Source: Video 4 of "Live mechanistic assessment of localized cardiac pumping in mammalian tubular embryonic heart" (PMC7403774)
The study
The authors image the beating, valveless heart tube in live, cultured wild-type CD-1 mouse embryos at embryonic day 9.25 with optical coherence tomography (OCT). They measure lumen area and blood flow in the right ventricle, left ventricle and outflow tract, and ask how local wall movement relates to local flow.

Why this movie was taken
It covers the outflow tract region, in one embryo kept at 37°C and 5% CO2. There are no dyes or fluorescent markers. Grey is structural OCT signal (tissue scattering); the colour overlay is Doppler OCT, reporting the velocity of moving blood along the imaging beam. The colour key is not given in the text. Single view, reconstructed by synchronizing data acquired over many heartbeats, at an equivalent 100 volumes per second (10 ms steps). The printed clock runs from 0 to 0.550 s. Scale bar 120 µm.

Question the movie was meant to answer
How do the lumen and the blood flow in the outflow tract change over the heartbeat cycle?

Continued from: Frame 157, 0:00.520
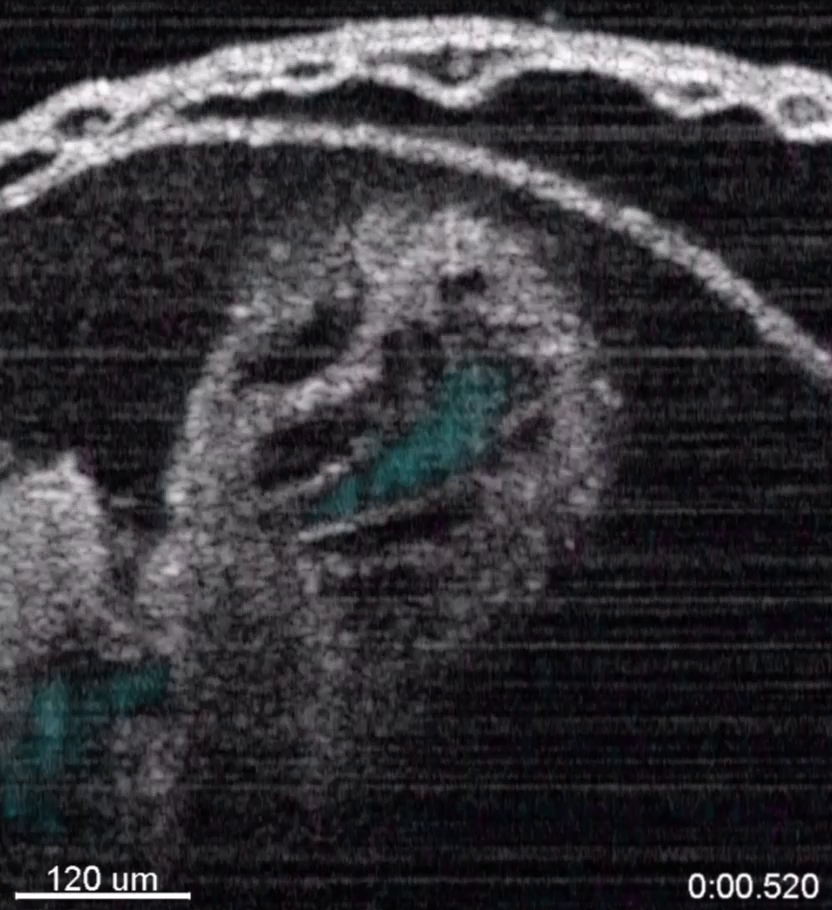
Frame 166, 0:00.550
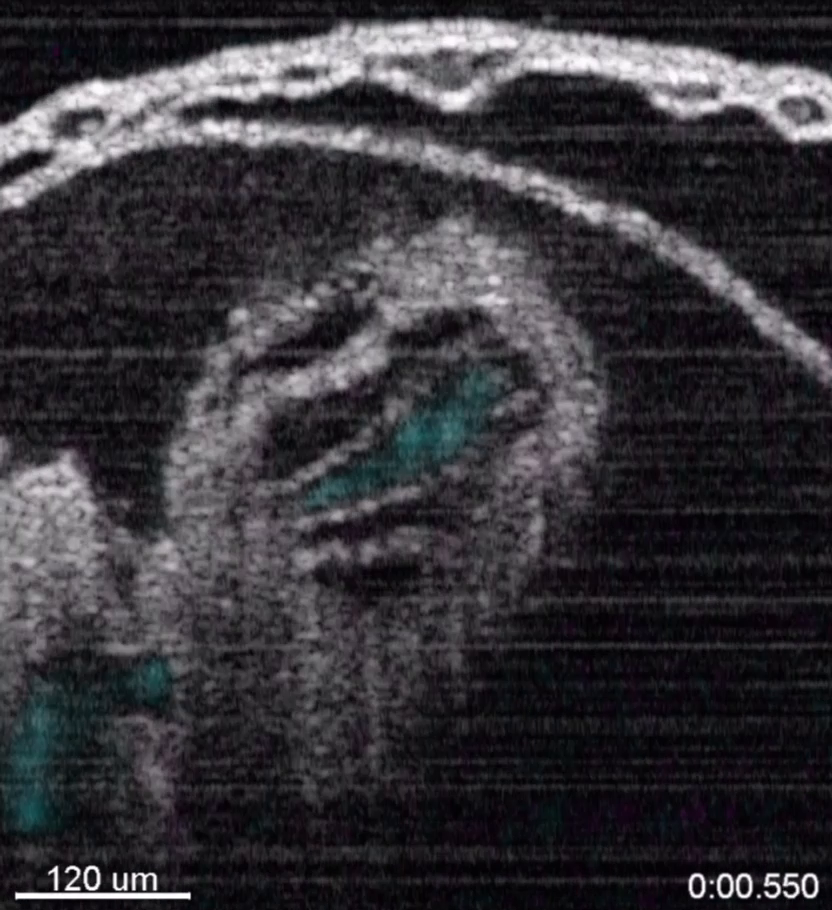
The outflow tract is passing its flow peak, and the heartbeat loop closes. Blood keeps moving with the same sign; its Doppler signal is strongest at about 0.53 s and only slightly weaker at 0.54 s, while the deeper channel peaks at the same time or just after. The near upper shoulder has almost stopped sinking, but the middle of the sleeve's top keeps drawing in.

The last step returns to the image seen at clock zero. The thinner, patchier stream, the broken side branch of the deeper channel and the newly opened gaps around the endocardium all arrive in this one step. The tissue changes in it about as much as in three ordinary steps. It is therefore partly a join between the end and start of the reconstructed beat, and the 10 ms rate of these changes should not be trusted. Easing flow and a narrowing lumen are still the direction in which the cycle continues.

One beat lasts 0.55 s, or up to about 0.57 s if the join skips a little time, roughly 105–110 beats per minute, with measurable flow for under half. Inward movement of the upper wall overlaps forward flow, so a local squeeze may assist ejection, but the pulse had already begun before it. Ventricular pressure remains the likelier main drive, with sealing the tract's clearest local role.

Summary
The outflow tract carries blood from the right ventricle toward the arch arteries without formed valves. Its myocardial sleeve surrounds soft cardiac jelly, probably the dark layer, and an endocardial tube that can collapse. At 0 s the lumen is open and blood moves with one Doppler sign. Flow falls to about a tenth of its peak by 0.040 s as the endocardial layers approach; the far side of the sleeve draws in most clearly from then to about 0.15 s. From about 0.12 s the endocardium is a single band without measurable flow. The far wall moves outward again from about 0.19 s, apparently relaxing, and jelly spaces lengthen by 0.350 s, yet the lumen stays shut. The endocardium begins to part around 0.37–0.38 s, flow returns near 0.46 s and it peaks near 0.53 s with the original sign. The 0.550 s frame is the 0 s frame again, so the movie shows one beat looped, and the abrupt last change is largely the seam. Blood in the deeper channel follows the tract by about 15 ms and fades later, as a downstream artery would. Pressure from the ventricle probably drives this flow, while the tract seals between pulses. Work by the same group also concludes that outflow tract flow appears not to be driven by local contraction [PMC9409458].

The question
The movie answers partly. The lumen with its lining is about 55–67 µm across during flow (0 s), narrows as flow decays (36–39 µm at 0.090 s), collapses to a band of about 21 µm (0.21–0.34 s), and reopens to 60–66 µm with returning flow (0.520 s). Doppler signal is detectable for roughly 0.20 s of a 0.55 s cycle, always with one sign, so no reversal is detected. Lumen opening and flow largely coincide, but the lumen starts to part about 80 ms before flow is measurable, and outer-wall movement also occurs without flow. A companion movie, apparently of the same heart (same 0.55 s loop, matching outflow timing), shows the ventricle filling while the tract is closed and narrowing as outflow appears. This supports ejection by the ventricle. True direction, speed and volume remain unknown without the velocity key and flow angle. A single plane cannot exclude tissue shifting through it, slow backflow or a local contribution to pumping.

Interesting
1. The lumen collapses as a slit along nearly the same axis on which it reopens, while jelly persists around it. Opposing jelly pads may serve as a primitive valve; in chick the tract is described that way and is closed for about half the cycle [PMC3402486]. Others argue that the pads are passive filler and that muscle contraction closes the lumen, with flow direction set elsewhere [PMC6463132]. The closure is clear, the mechanism moderately likely. Enzymatic digestion of hyaluronan, with Doppler imaging, should impair sealing and might reveal backflow.

2. The sleeve seems to relax nearly 200 ms before the endocardium parts, and parting precedes measurable flow by roughly 80 ms. Relaxation may permit reopening without causing it at once, with slow filling that escapes Doppler coming before the ejection pulse. Confidence is low to moderate. Simultaneous imaging of the right ventricle and labelled blood cells, or pressure recording, could test this.

3. The two sides of the outer wall move at different times. The near upper shoulder sinks about 55 µm as flow surges (0.48–0.52 s), while the far side makes its main inward movement roughly 90 ms later, as flow fades. This could be a travelling contraction, or an adjoining fold and twisting through the plane. Confidence is low. Volumetric tracking of wall, jelly and lumen over one fixed tissue segment would separate these.

